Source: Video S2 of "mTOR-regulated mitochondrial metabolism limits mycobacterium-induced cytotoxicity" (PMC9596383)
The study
The authors infect zebrafish larvae with Mycobacterium marinum (Mm), a close relative of the tuberculosis bacterium, and test what the metabolic regulator mTOR does in the innate response to infection.

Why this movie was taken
To watch infected macrophages live in mtor fh178/fh178 mutants (a nonsense mutation in mtor) and in mTOR-sufficient siblings. Larvae were infected through the caudal vein 2 days after fertilization and filmed 2 days after infection by time-lapse confocal microscopy. Green: macrophages, Tg(mpeg1:YFP). Magenta: fluorescent Mm. Grey: the larva's tissue. Arrows, where present, were added by the authors to mark cells of interest. The first and last frames seem to show different fields, so the movie probably plays clips of different animals one after another; the order of genotypes and any restart of the clock are not confirmed. The printed clock reads 0:00:00 in the first frame and 6:28:00 in the last; methods give 2-5 min between images. Scale bar 50 µm.

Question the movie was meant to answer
What happens to infected macrophages over several hours, and does it differ between mutants and siblings?

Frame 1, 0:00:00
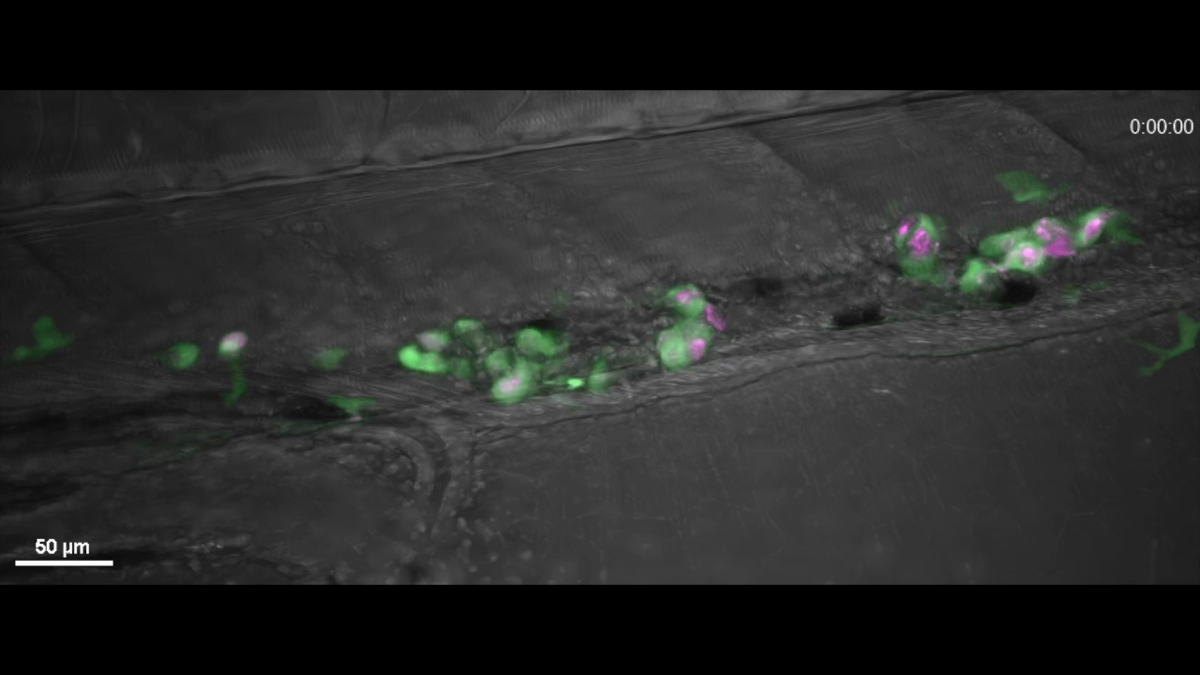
Macrophages in the ventral tail of this larva have taken up Mm and now house it, in and around the caudal vein and its blood-forming tissue. From other work, macrophages engulf blood-borne mycobacteria within hours, but Mm survives and multiplies inside them. Infected cells recruit others and build early granulomas; if a host cell dies, newly recruited macrophages can take up its bacteria, or the bacteria can grow outside cells [PMC4509513]. mTOR kinase promotes protein synthesis, glycolysis and mitochondrial metabolism and restrains autophagy, so its loss could either help macrophages digest Mm or leave them unable to withstand it. The movie bears on this by following the cells' fate.

Two days into infection, the mpeg1:YFP macrophages sit mostly in clusters below the muscle segments, many rounded and closely packed, consistent with early granulomas. Bacterial load is uneven: several cells hold compact Mm clumps surrounded by YFP-filled cytoplasm, whereas others show little or none. Outlying macrophages with little visible Mm are more elongated or branched, as patrolling cells usually are. Most infected cells retain YFP, suggesting intact membranes, though a few Mm patches at cluster edges have little YFP over them. These may be bacteria released by dead cells, or bacteria in dim or out-of-focus hosts. The genotype is not identified here.

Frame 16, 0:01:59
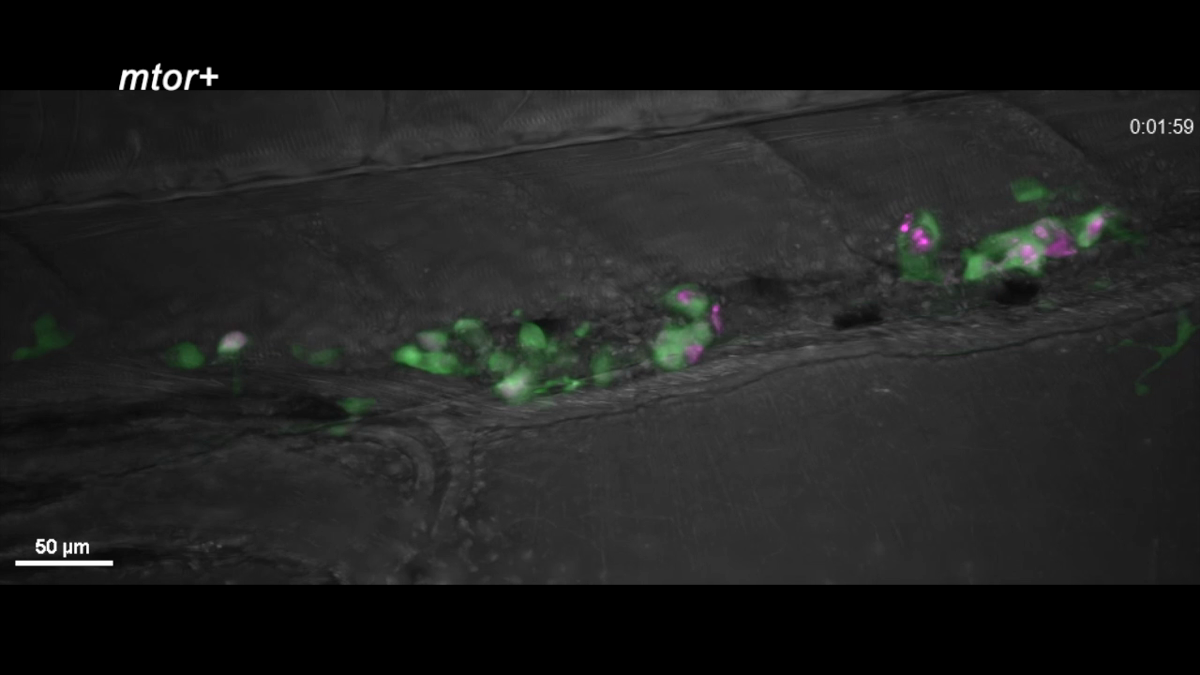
The label now identifies this larva as mtor+, so these are mTOR-sufficient macrophages, the baseline for the mutants. Over about two minutes, its infected cells hold on to their bacteria. The main Mm clumps stay at the same sites within YFP-filled cytoplasm, and no host visibly bursts or loses its YFP, although two minutes says little about longer-term survival.

The more lightly infected macrophages are reshaping. A bright, compact cell along the lower edge of the central cluster spreads into a thin strand, and the branched cell in the fin fold draws out a long, slender process. Such changes are probably driven by actin remodelling as macrophages probe or crawl through tissue. Two small YFP patches also appear at the cluster's upper edge. They could be protrusions or cell fragments, but a slight focus shift could also reveal them, and it could explain the sharper Mm spots in the rounded cell near the muscle.

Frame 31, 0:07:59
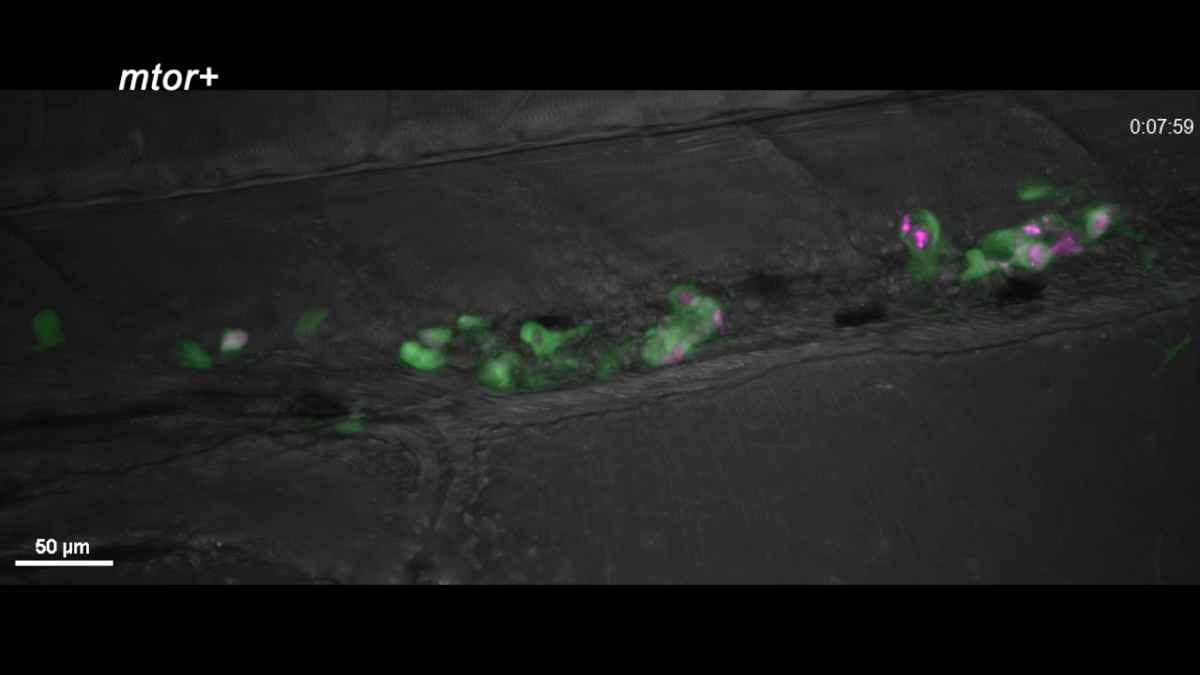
The mTOR-sufficient macrophages keep remodelling while most of their Mm stays in place, so the infected clusters are active but show no clear host death. An oval macrophage at the top of the central cluster elongates over about six minutes and comes to appear joined to a slender arm reaching toward the neighbouring infected group. One of the small patches noted earlier lies along this arm, which favours a protrusion or touching neighbour over debris. The round dark space in the cell body is probably its nucleus or a vacuole.

Along the lower edge, the thin strand shortens to a bright bead and then disappears, as a retracting process might. The infected cell beside it first shows a distinct Mm clump, which is missing at the end, although a YFP-filled cell remains nearby. Mm also dims in the adjacent group, so a focus change or cell movement is likelier than bacterial killing within two minutes. Farther along the tissue, a faint macrophage becomes compact and shifts toward the muscle.

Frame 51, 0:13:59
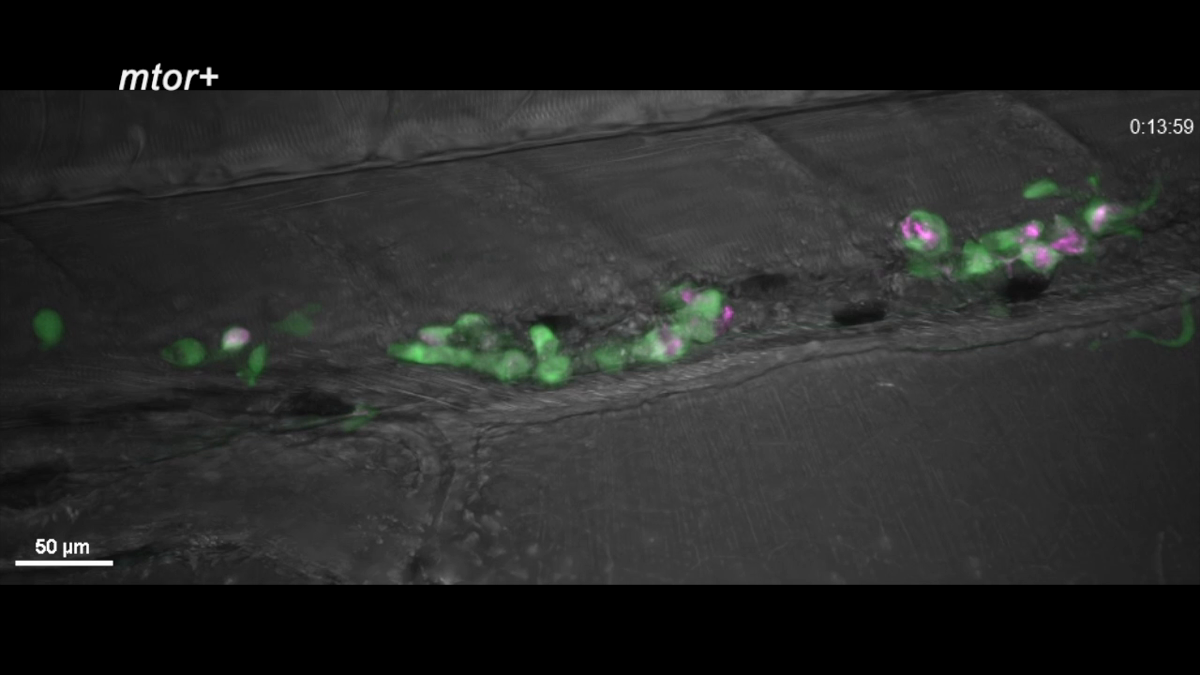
The mTOR-sufficient macrophages continue to crawl and reshape, with no clear host death at 14 minutes. The elongated macrophage at the top of the central cluster loses its sideways arm within two minutes, supporting a retractable protrusion, and repolarizes across the tissue. Its body shifts toward the lower edge while a narrow knob trails above, then it shortens against a rounded YFP-bright neighbour. It is probably pulling in its rear by actomyosin contraction; whether the neighbour is a separate cell or part of the same one is unclear.

A small macrophage appears beside the isolated infected cell and then elongates, as one crawling into the imaged plane would. Mm remains in all the main groups. In the rounded cell near the muscle it goes from a few spots to a broader set of clumps, too fast for growth; cargo movement or the focus shift also visible in the tissue is likelier. One Mm patch at the central group's outer edge still has little YFP, leaving its host status unresolved.

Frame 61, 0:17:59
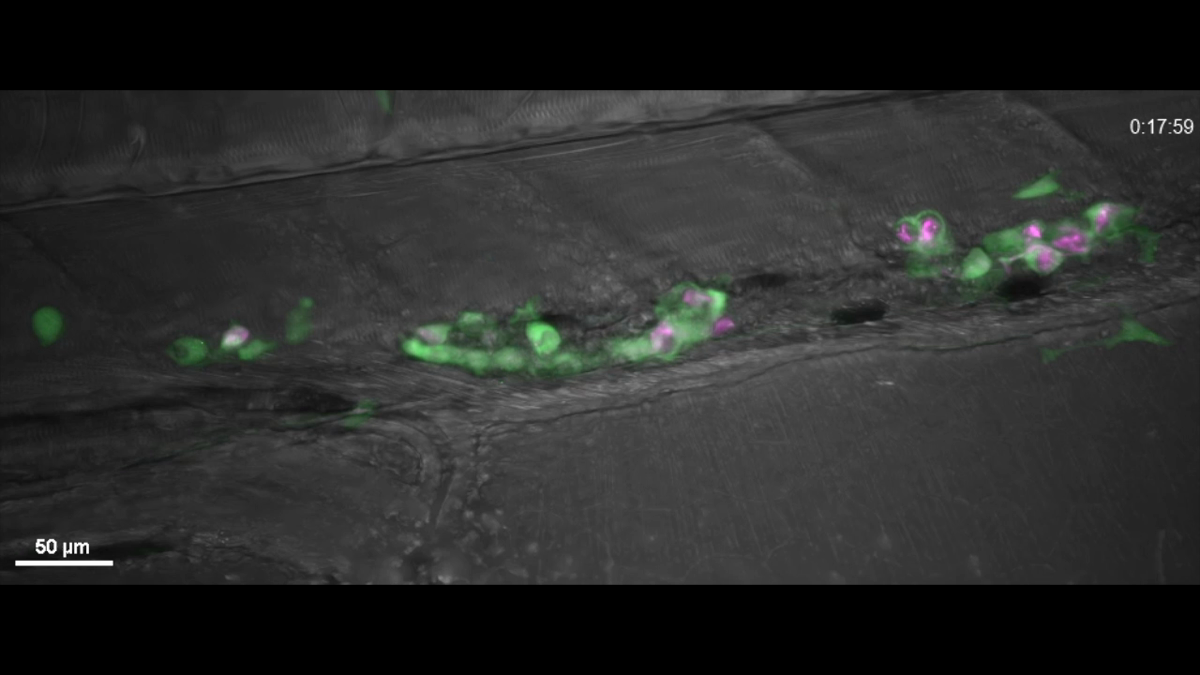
Infected macrophages in this mTOR-sufficient larva keep rearranging around their Mm, with no convincing host lysis at about 18 minutes. The elongated macrophage at the top of the central cluster finishes rounding up, with the same dark space inside it. Its rounded neighbour looks mottled by 15:59, then merges visually into a dimmer band along the cluster's lower edge. Their separate changes favour two cells rather than one. The neighbour has probably flattened or left the focal plane; lysis is possible, but no clear fragments appear. A ragged YFP patch above the rounded cell could be a new ruffle or another cell.

The small macrophage beside the isolated infected cell turns and comes to lie against it, perhaps drawn by host or bacterial signals. The fin-fold macrophage gathers its long process into a broader, triangular body. Near the muscle, Mm now lies in two clumps with separate YFP rims, suggesting two adjoining hosts or two compartments. The outer, YFP-poor Mm patch persists.

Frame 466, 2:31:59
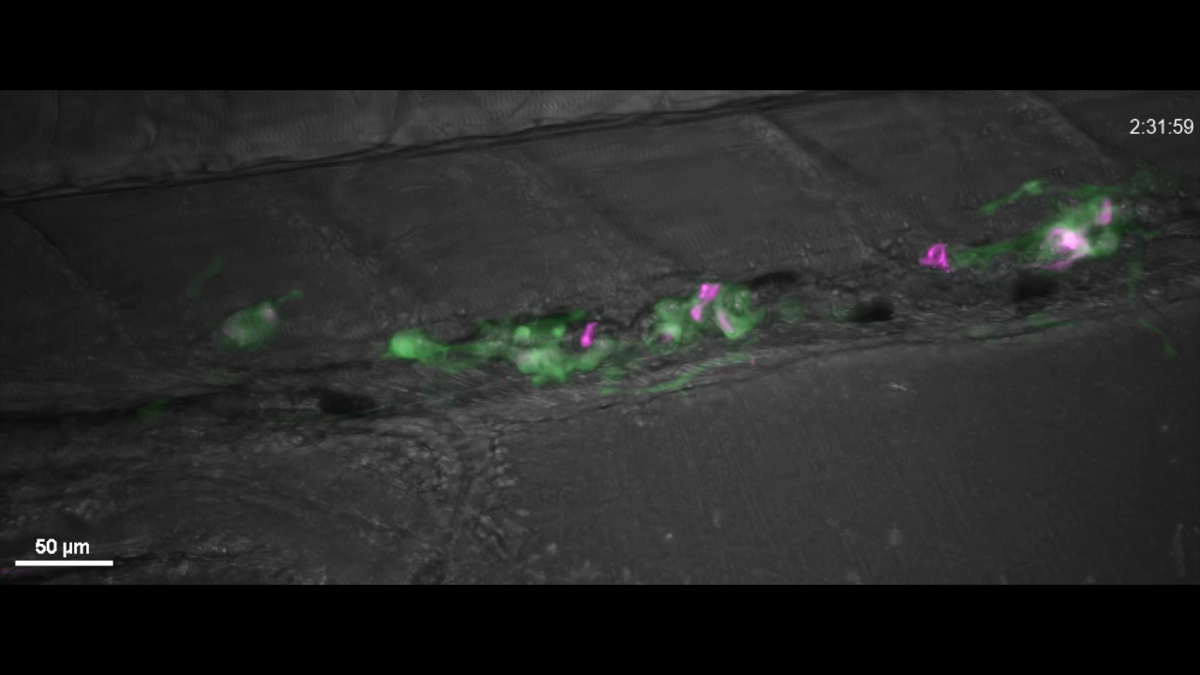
Infected macrophages die even with mTOR intact, and here the whole cycle of death and re-uptake plays out. The isolated infected cell, which the authors arrow from about 1:12 to 1:46, keeps YFP around one compact Mm clump until 1:37:59. Over the next ten minutes most of the YFP over that clump disappears while the bacteria stay put, which fits a host whose membrane has failed. Macrophages were already pressed against it, probably drawn by the infected or dying cell. They close over the clump between about 1:56 and 2:02, and the Mm then spreads, dimmer, through a large YFP-filled cell before gathering partly at one pole by 2:26. The dimming could mean dispersal, depth or the start of digestion.

The rounded host near the muscle goes more quietly. Its YFP rim thins, pulls aside from about 1:38 and is gone by 1:58, leaving a bright, angular Mm patch that a thin macrophage process approaches without engulfing. Whether the host died or crawled off its cargo is unclear. A third Mm clump, at the edge of an infected macrophage near 0:48, ends up largely bare in the central cluster beside a moving macrophage. Other infected cells persist, and those farthest along the tissue gather around one large Mm mass.

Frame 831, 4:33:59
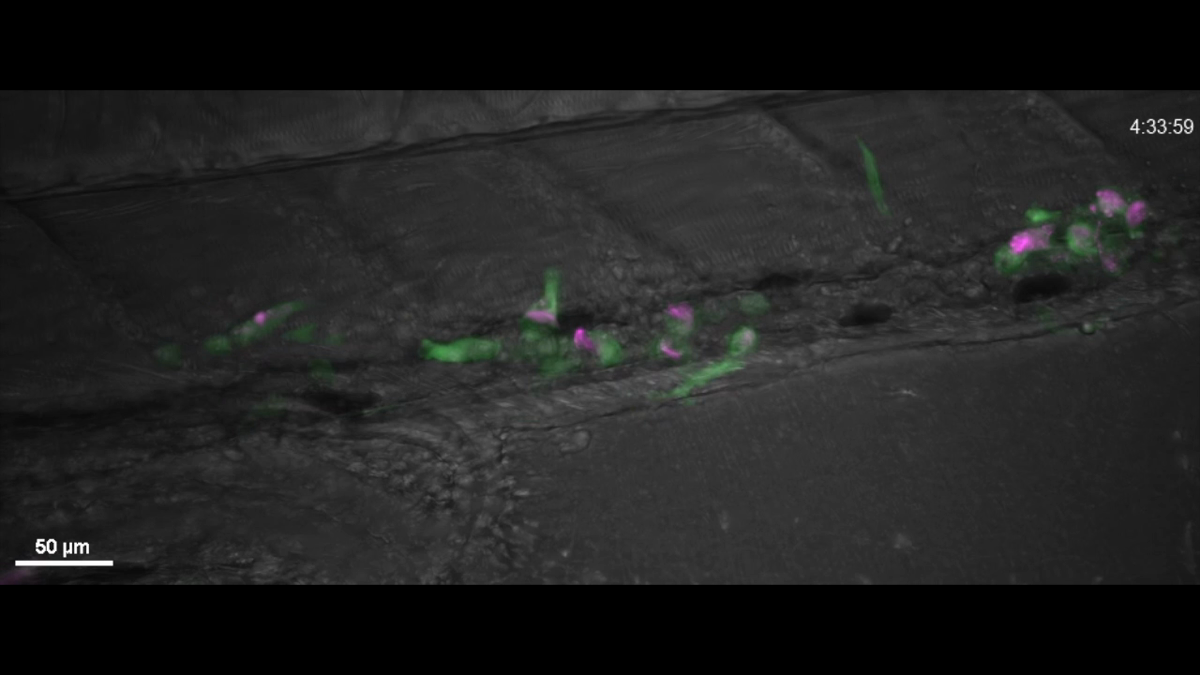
Macrophages in this mTOR-sufficient larva retrieve exposed bacteria, and infected cells spread out over two hours while Mm persists. The bare muscle-side patch, still until about 3:00, is carried roughly 33 µm along the tissue to the next infected group by 3:24, with YFP processes attached to its leading side. Macrophages are therefore probably hauling it, and by 4:26 YFP lies along and beneath it, so contact or partial engulfment is likely. In the receiving group, the large Mm mass loses its tight YFP cover from about 3:16 and breaks into several clumps by 3:30, still among YFP-positive cells. Its host may have died and been shared out by neighbours, or the cell may have changed shape.

The continuous YFP mass in the central cluster is now separate cells. The central clump called bare earlier gains a YFP rim by 4:25:59, then lies at a macrophage's edge again, so contact or partial engulfment is likelier than lasting isolation.

Beside it, a rounded infected macrophage extends a column toward the muscle from 4:17:59. Its body then dims, leaving Mm at the column's base, perhaps trailing cargo or early host damage. Another rounded infected macrophage apparently crawls toward the lower edge, still YFP-bright.

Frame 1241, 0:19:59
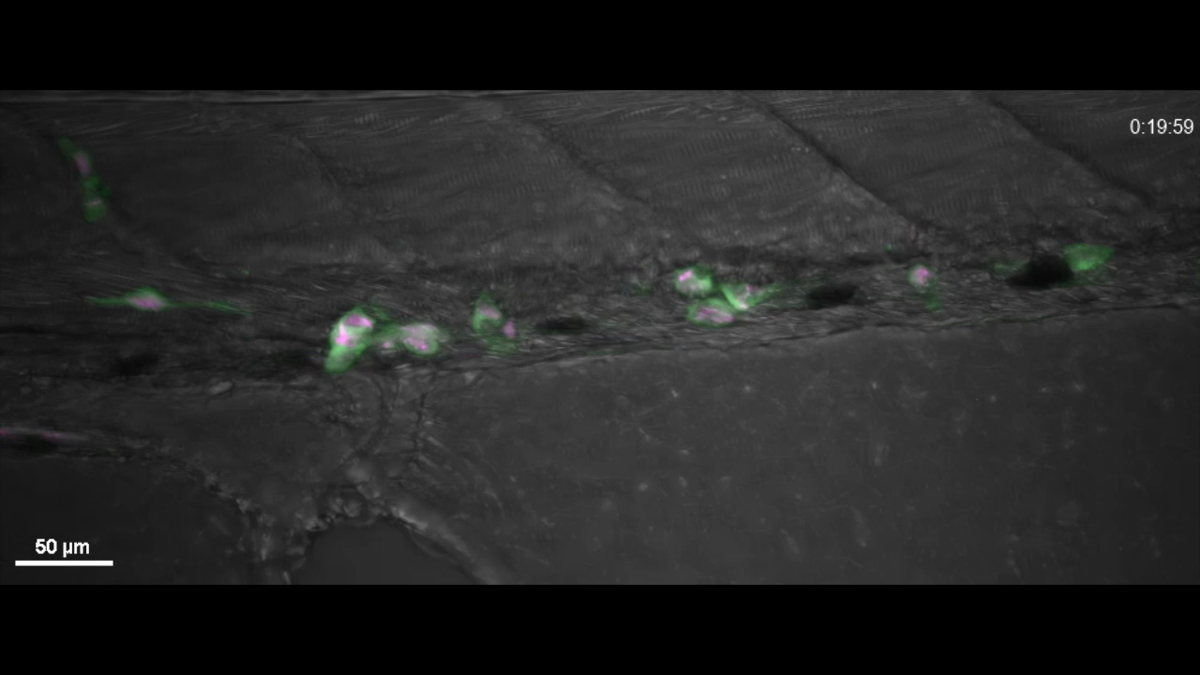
The film now moves to an mtor-/- larva and its clock restarts, after the mTOR-sufficient larva closes with another abrupt host loss. There, the infected macrophage with the column keeps its YFP until about 5:14, then loses roughly two-thirds of it within four minutes, while its Mm stays as a bare clump to the end of that clip and a nearby infected macrophage stays bright. That fits lysis, so sudden death is not unique to mutants. Other infected hosts in that larva, including the one that took up bacteria earlier, still hold YFP around Mm at 6:28.

In the mutant, two days into infection, macrophages are present, have taken up Mm and are still shape-changing, so early failure to engulf or move is not evident. Mm lies inside most YFP-positive cells here, but differences in dose or field prevent a genotype comparison. Over 20 minutes, no host clearly lyses. In the infected pair, one member keeps two Mm clumps. Its neighbour withdraws a Mm-bearing tip within four minutes, then rounds up with its bacteria gathered in the body, probably by actomyosin contraction. The slender infected cell farther along the tissue keeps its processes. Two small Mm patches, one beside an oval macrophage and one isolated, carry little YFP from the start, so their hosts may already be dead, dim or out of focus.

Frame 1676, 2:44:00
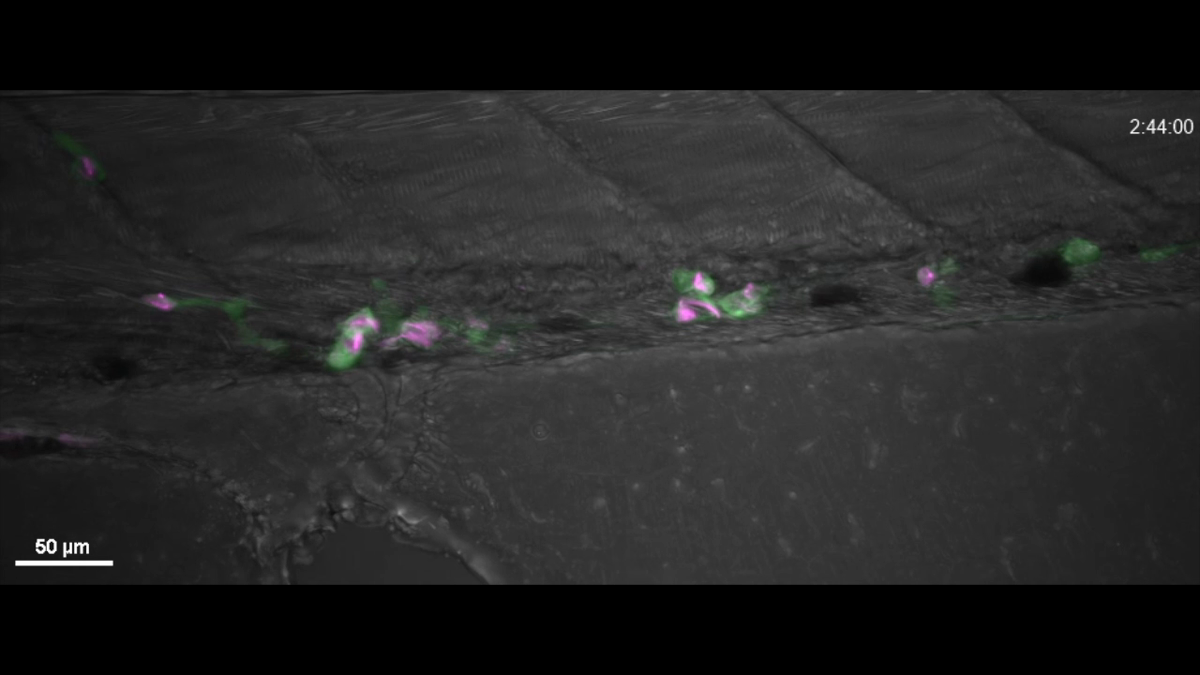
An infected mutant macrophage now appears to die and leave its bacteria behind, the clearest host loss in this larva so far. The arrowed cell, the one that rounded up in the infected pair, still has a YFP rim around a large Mm mass at 2:22:00. From 2:28:00 its YFP shifts to one side and thins, and by 2:36:00 it is nearly gone while Mm stays in place. Its partner keeps YFP, so a general focus shift is unlikely. Cytosolic YFP escaping through a ruptured membrane, as in lytic death, fits best. Mitochondrial energy failure under mTOR loss or mycobacterial membrane damage could underlie it, but neither is visible.

In the next group along the tissue, free Mm collects against an already infected macrophage. A bare clump appears beside it at about 1:38, moves in within a few minutes and stays, and a separate strand joins the same mass between 2:40:00 and 2:44:00. The macrophage may be drawing them in, but YFP shrinks to a strip on the mass's inner side, so this host may be failing under its load, or its neighbour may supply that strip. Surviving macrophages still crawl, and a branched YFP process now links the slender infected cell's site toward the pair. Host loss also occurred in the mTOR-sufficient larva, so a faster death rate remains unproven.

